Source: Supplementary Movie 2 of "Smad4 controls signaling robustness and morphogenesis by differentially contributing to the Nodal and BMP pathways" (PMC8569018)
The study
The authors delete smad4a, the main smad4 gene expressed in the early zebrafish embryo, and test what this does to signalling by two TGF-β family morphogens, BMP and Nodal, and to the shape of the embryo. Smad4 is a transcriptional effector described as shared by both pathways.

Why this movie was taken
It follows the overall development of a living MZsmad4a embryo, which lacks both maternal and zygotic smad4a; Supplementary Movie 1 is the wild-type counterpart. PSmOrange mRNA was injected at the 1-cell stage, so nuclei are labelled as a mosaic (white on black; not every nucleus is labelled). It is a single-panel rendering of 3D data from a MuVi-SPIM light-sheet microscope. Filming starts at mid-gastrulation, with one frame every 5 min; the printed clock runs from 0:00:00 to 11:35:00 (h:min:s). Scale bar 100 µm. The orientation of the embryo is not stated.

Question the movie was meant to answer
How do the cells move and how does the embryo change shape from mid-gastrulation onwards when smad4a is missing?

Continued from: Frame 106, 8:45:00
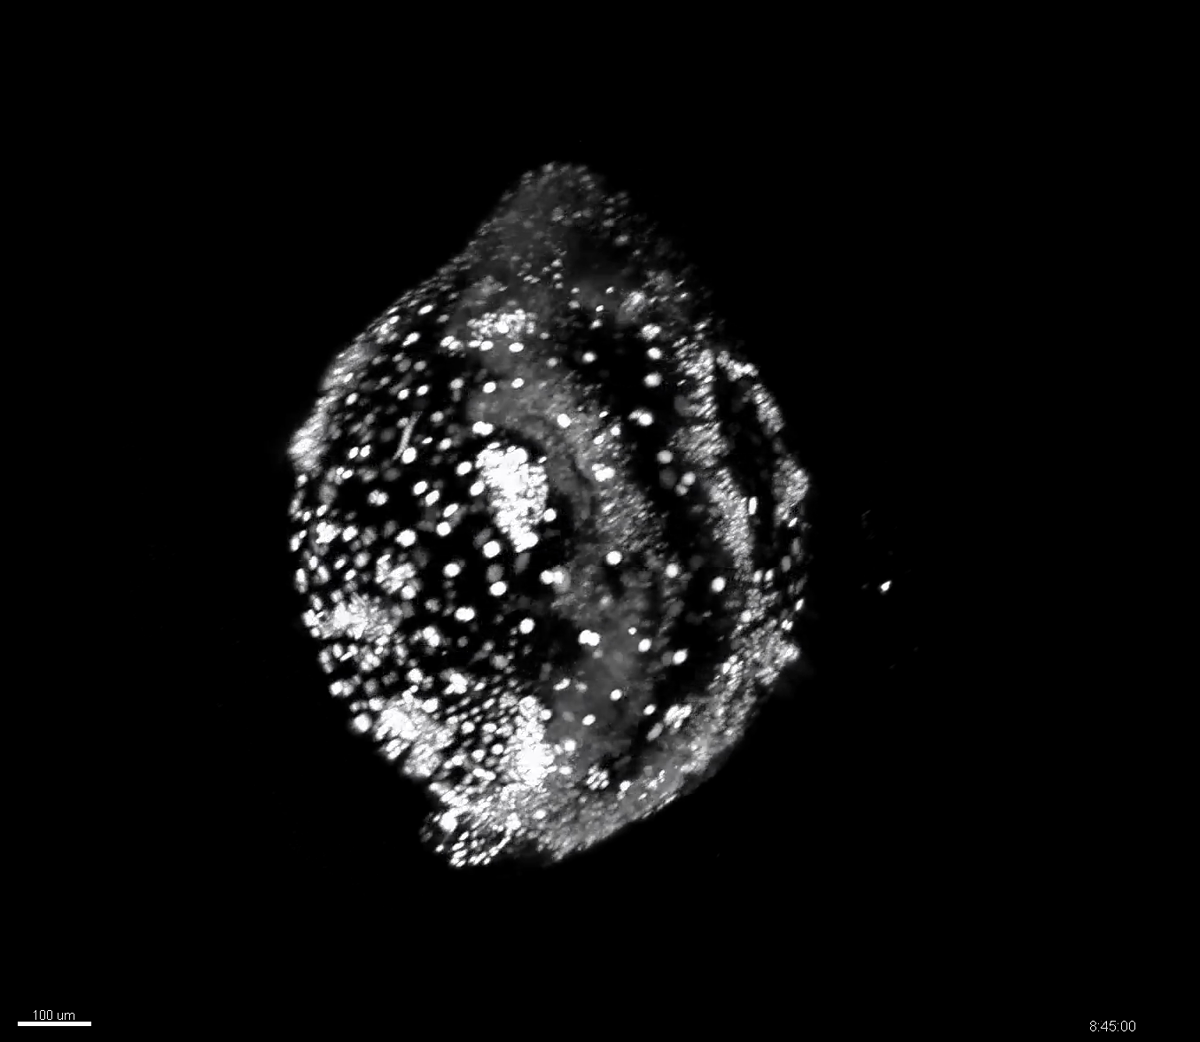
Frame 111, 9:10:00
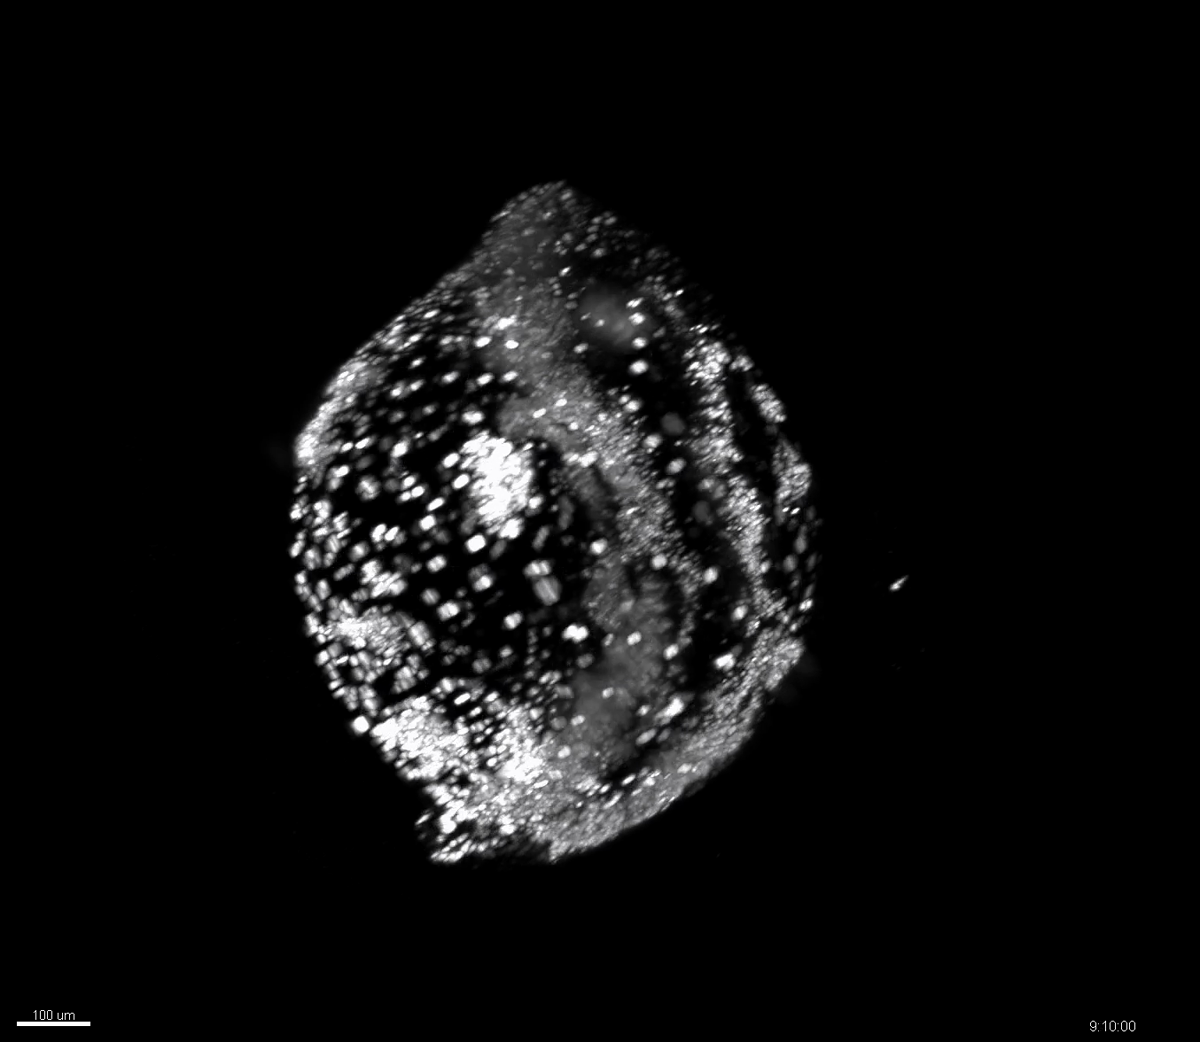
The smad4a-less embryo continues to shorten, with no sign of renewed extension. The pointed end retracts about another 25 µm and total length falls to roughly 940 µm, while the middle stays just above 700 µm. The knob now merges into the body on one side and keeps a shallow shoulder on the other. The constriction is therefore probably weakening, or the knob is tilting. This retraction proceeds while rolling has stopped, so a turn about the long axis is not its cause.

Rolling resumes only in the last five minutes. Large, probably enveloping-layer nuclei and the central deep-cell cluster hardly move until 9:05, then travel together about 15-20 µm, while the diffuse fine-nuclei tissue and the other lengthwise band shift 10-16 µm the opposite way. This band had barely moved earlier; its countermotion now supports a deeper or far-side position. The cluster rounds up slightly, as a cohesive group would, although changing viewing angle could contribute.

A large, pale oval body beside the cluster becomes more conspicuous around 9:00. It could be a yolk syncytial nucleus coming into view. The nuclear doubling at 9:10 comes with the movement, so it is not evidence of division.

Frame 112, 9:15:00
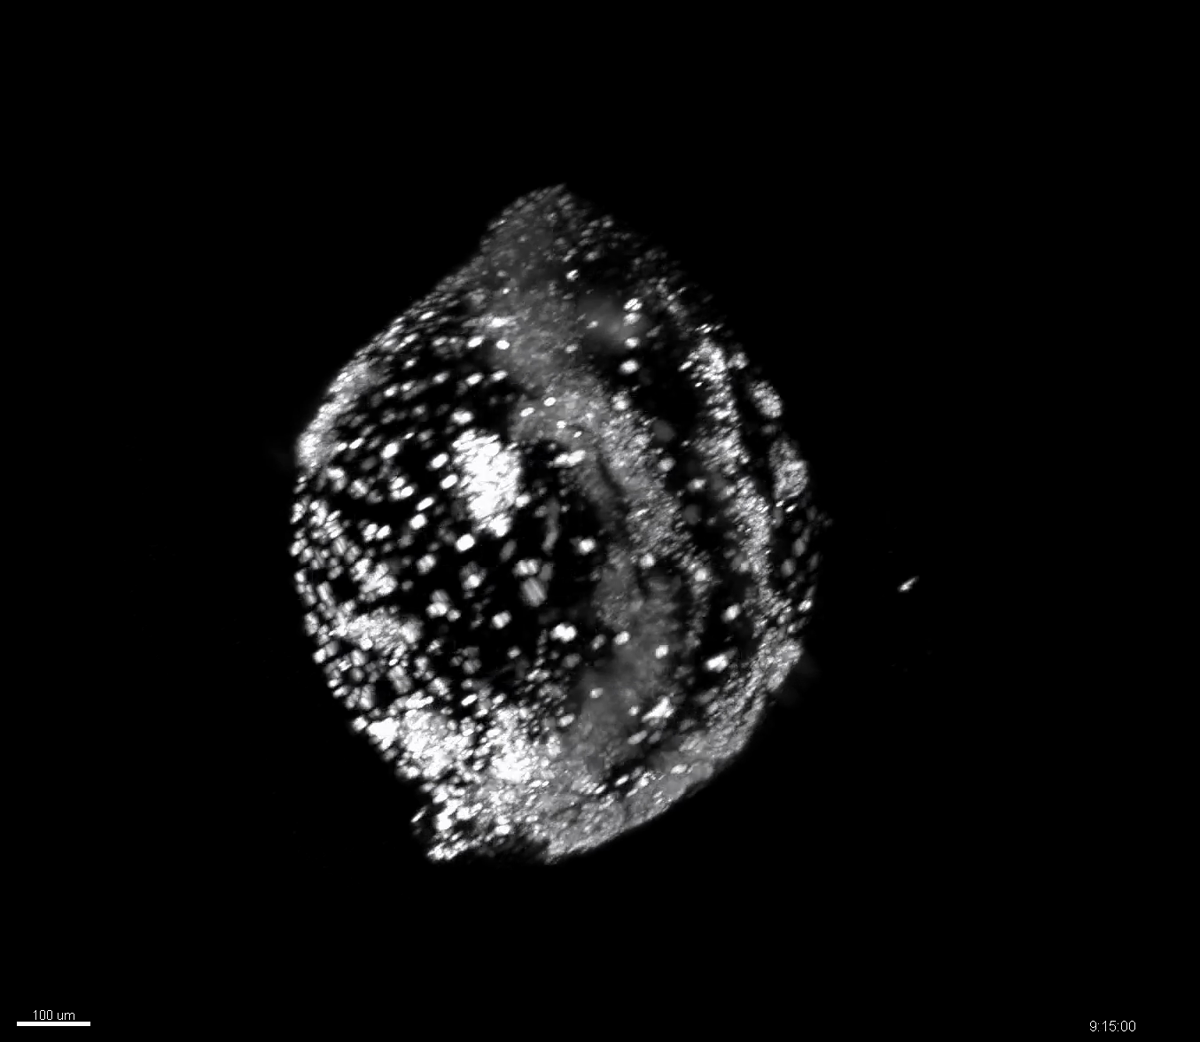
The roll that began at 9:05 carries on at about the same pace in this smad4a-less embryo. Large nuclei, probably in the enveloping layer, travel another 12-16 µm around the circumference in five minutes, and the compact deep-cell cluster goes with them by about 13 µm without changing size. The diffuse fine-nuclei tissue and its cleft shift about 12 µm the other way, and the other lengthwise band does the same by about 10-12 µm, as far-side tissue would. The motion therefore comes in bursts separated by stillness, rather than as a steady creep; its cause is not visible, but the bright body outside the embryo shifts in the same step, which suggests the whole specimen turns.

Several pale, oval bodies near the diffuse tissue travel with the large surface nuclei, not against them. They therefore lie on the near side, which fits yolk syncytial nuclei moving with the cover.

Length is close to 930 µm and the middle stays a little above 700 µm, so shortening is slight here and no extension resumes.

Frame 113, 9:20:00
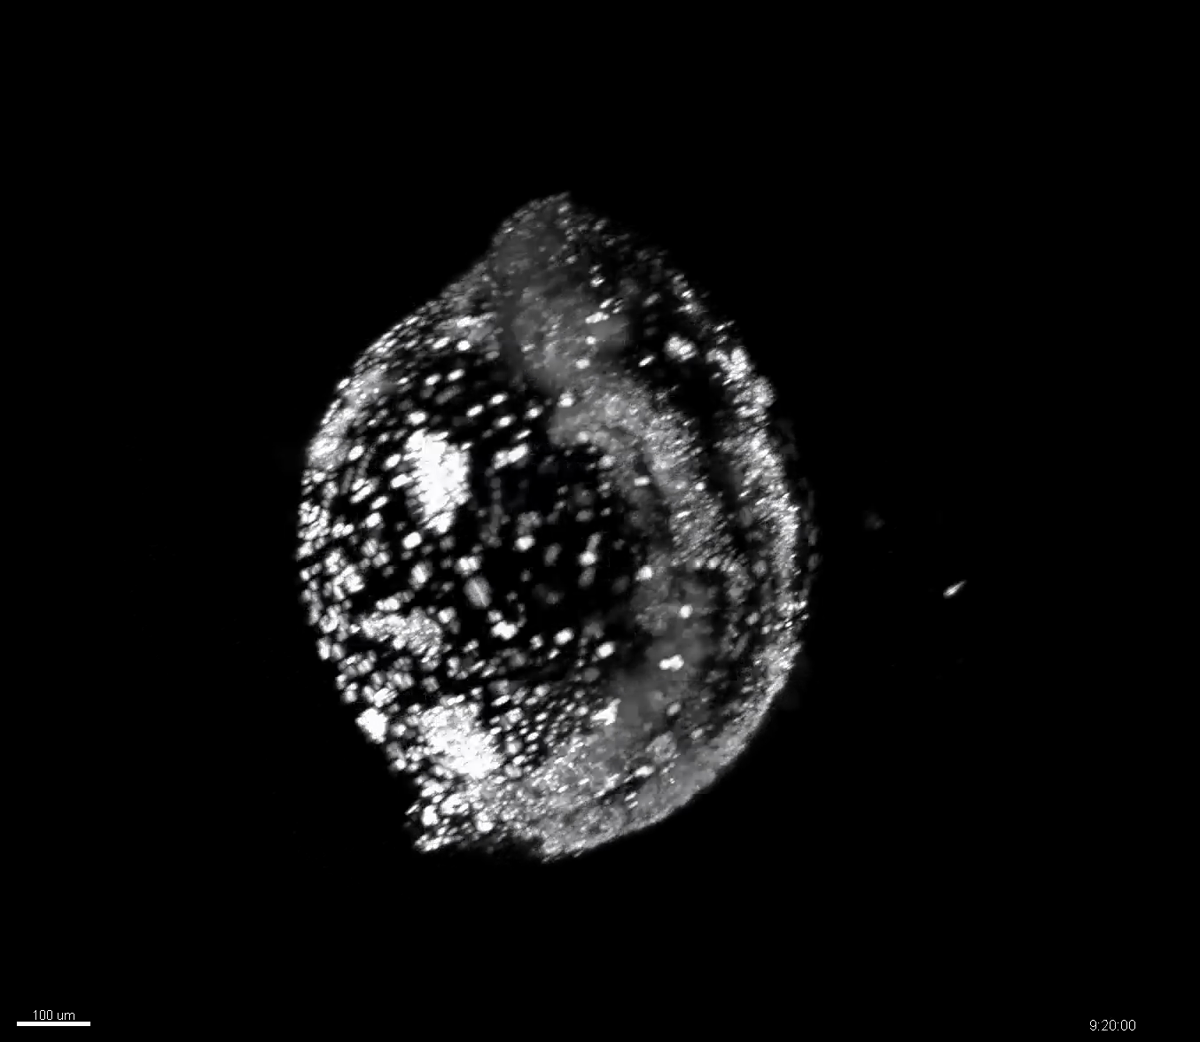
The smad4a-less embryo rolls much faster, its biggest burst since about 7:25. Large nuclei, probably in the enveloping layer, travel 65-80 µm around the circumference in five minutes. The compact deep-cell cluster goes with them by about 70 µm and keeps its size, so it remains closely associated with the cover.

The diffuse fine-nuclei tissue shifts roughly 55 µm the opposite way, and the other lengthwise band moves about 40 µm that way until it nearly meets the flank. Opposite motion of comparable size favours whole-embryo rolling over slip between layers, and confirms that both tissues lie on the far side. A speckled clump near the opposite flank also moves against the cover, so it probably lies deep or on the far side.

The turn shows the diffuse tissue better: it curves along the embryo from beneath the knob to the blunter end with a cleft within its upper half. Such a long, continuous tract could be the body axis. The bright mass at the blunter end shifts with the surface, exposing evenly spaced nuclei; this is mainly relocation, not compaction. Length slips to about 920 µm, so the embryo as a whole does not extend.

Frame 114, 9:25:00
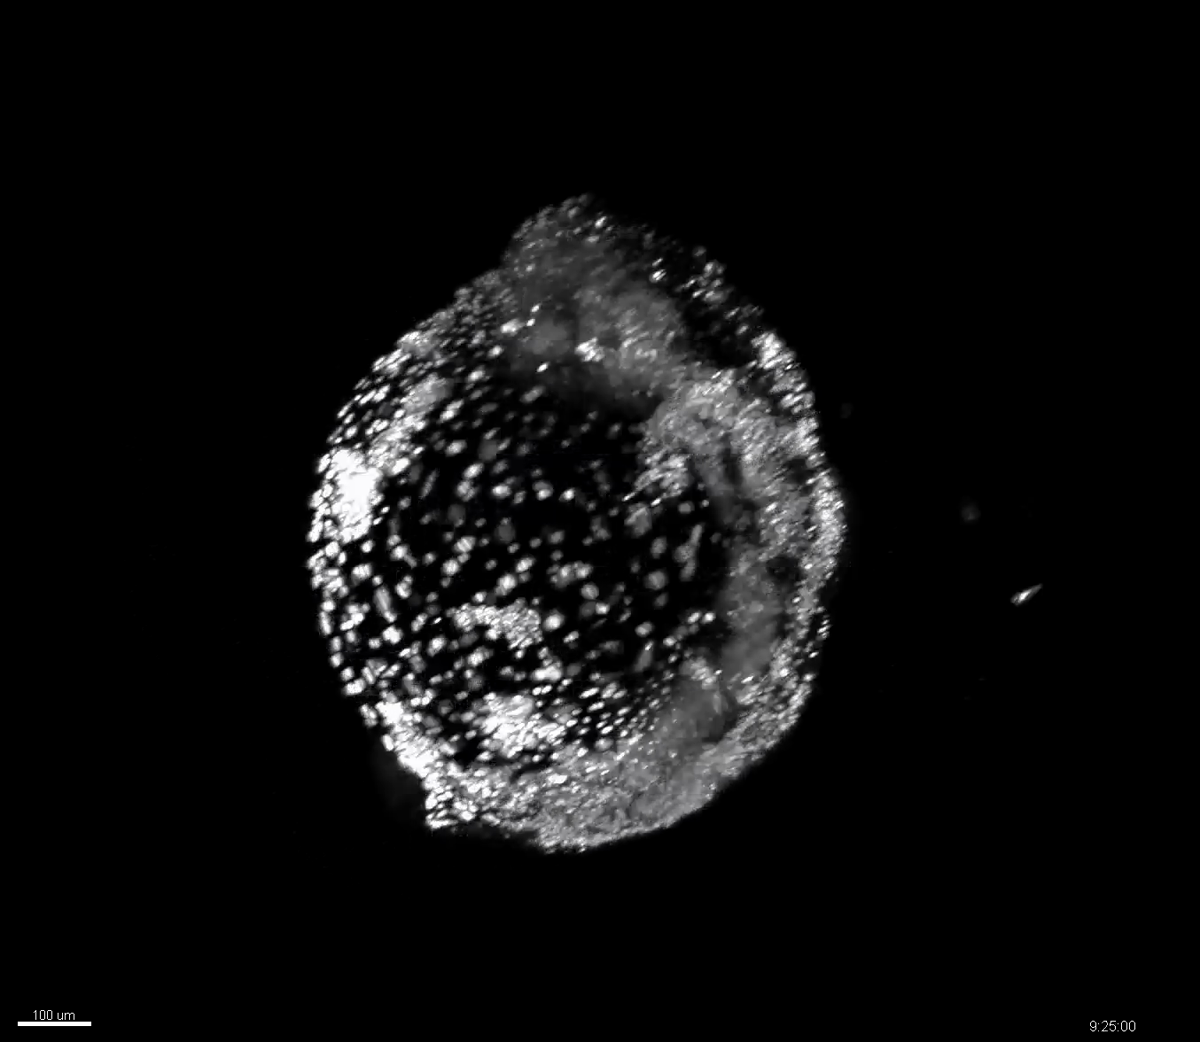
The smad4a-less embryo rolls faster still, and the turn now carries the compact deep-cell cluster almost to the flank. Cluster, neighbouring enveloping-layer nuclei and an oval, probably yolk syncytial, nucleus travel together about 120–130 µm in five minutes. The speckled clump moves about 135 µm the opposite way across the cleared yolk, and the diffuse fine-nuclei tissue about 80–100 µm, as far-side tissue should. Detached bodies outside the embryo also shift by 100 µm or more, so the whole specimen is probably turning passively, rather than its tissues contracting.

The cluster looks narrower because it is now seen nearly edge-on. Fresh pale oval nuclei cross the middle, still well spaced, so the cover shows no tear. The diffuse band overlaps the lengthwise band at the flank; this cannot be called fusion.

Length is about 900 µm, while width reaches roughly 730 µm. The embryo looks rounder, but a changed viewing angle could explain this. The knob's shoulder steps in sharply again on one side, so its earlier softening was partly viewpoint.

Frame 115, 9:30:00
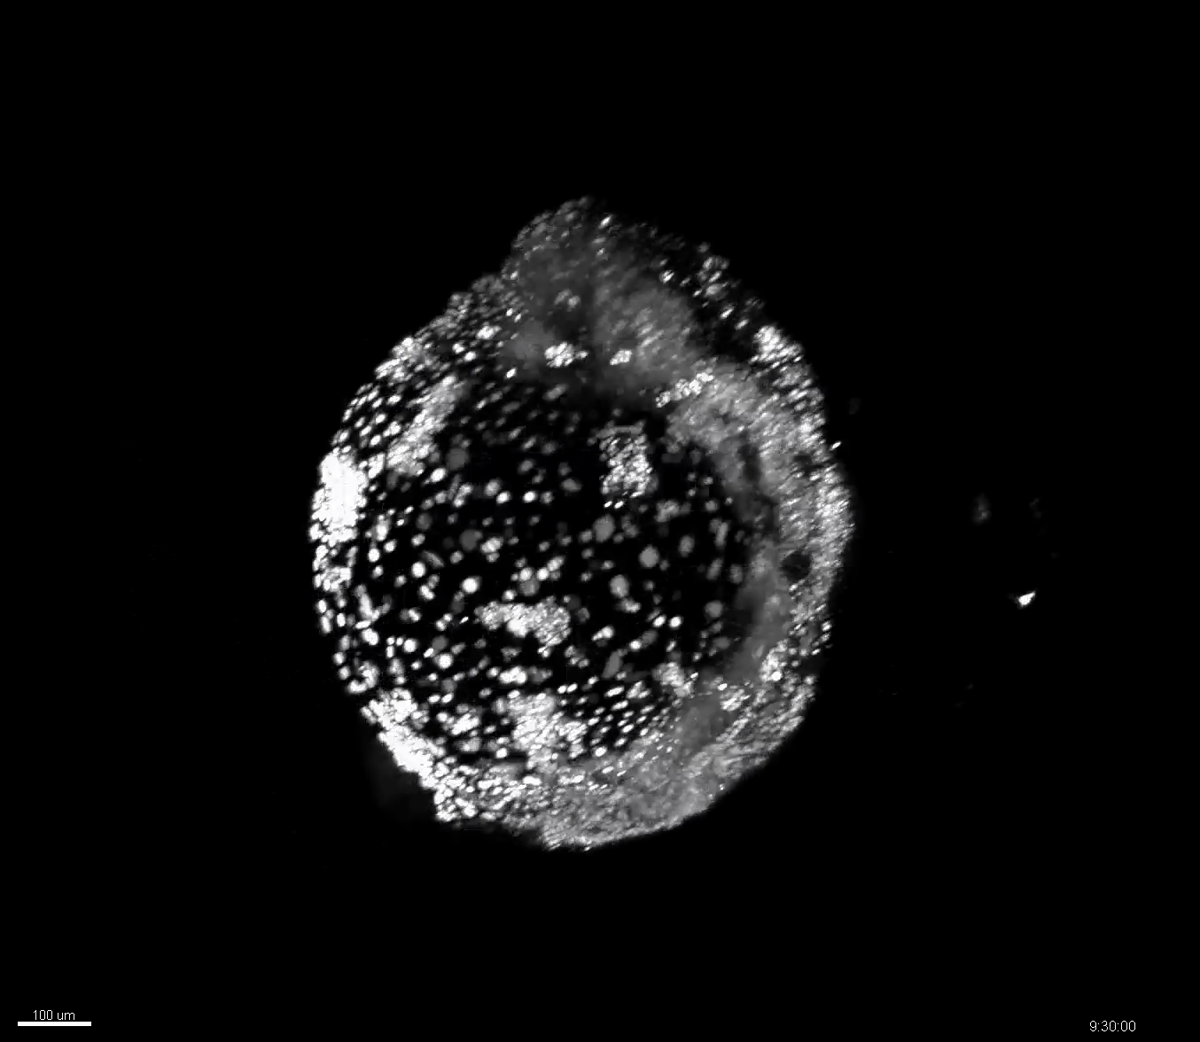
The rolling of the smad4a-less embryo slows sharply. The large surface nuclei and the pale oval, probably yolk syncytial, nuclei travel only about 40-50 µm around the circumference, roughly a third of the previous step. The compact deep-cell cluster moves about 25 µm and now sits on the flank. The speckled clump still goes the opposite way, by about 30 µm, keeping its size, so it holds together as a cohesive island.

The turn also exposes how separate some deep-cell groups are. An island of small nuclei, about 60 by 90 µm, comes clear of the diffuse band with the near-side nuclei, and a streak beside the compact cluster parts from it in the opposite direction. Both joins were therefore probably overlap between near and far tissue, not continuity.

The diffuse band itself does not break up. Together with the lengthwise band it now forms one broad tract curving along the flank from beneath the knob to the blunter end. This is the best candidate for a body axis here, although two layers seen edge-on could also look continuous.

Nuclei look rounder and crisper, so some of their earlier slant was motion smear. Length stays near 900 µm, and the cover remains evenly populated.

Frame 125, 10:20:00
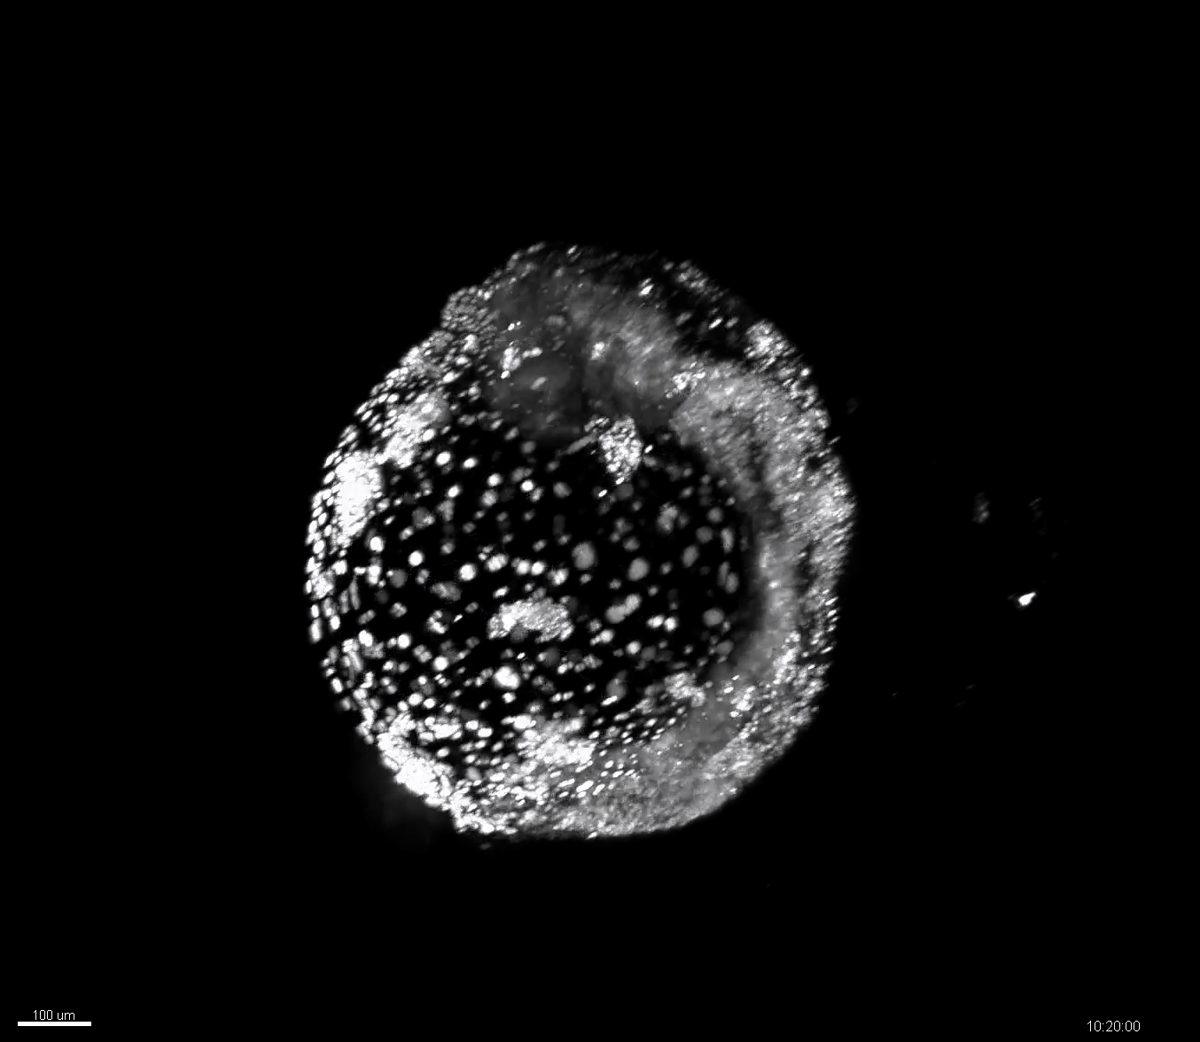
The embryo without smad4a keeps rounding up, now with rolling nearly stopped. The pointed knob sinks steadily toward the body by about 60 µm, total length falls from roughly 900 to 830 µm, and width stays near 750 µm. Because this continues without the fast turn, the rounder shape noted at 9:25 is probably at least partly real. Weaker constriction, or tension across the surface, could draw the tip in. Some large nuclei drift 15-25 µm toward the blunter end, as they would if the knob tilted toward us, but others stay or move the opposite way, so tilting is only weakly supported.

Deep cells still coalesce and move. The near-side island changes from a block into a smaller wedge with a side arm and travels about 30 µm toward the knob, while the speckled clump arches slightly but stays in place, fitting persistent cell cohesion.

The compact flank cluster creeps about 20 µm back toward the middle as neighbouring pale nuclei drift the other way, so its attachment to the cover is looser than I suggested at 9:20. The large surface nuclei stay spaced. The broad curved tract along the flank keeps its place and thickness, so whatever tissue it holds is not visibly extending.

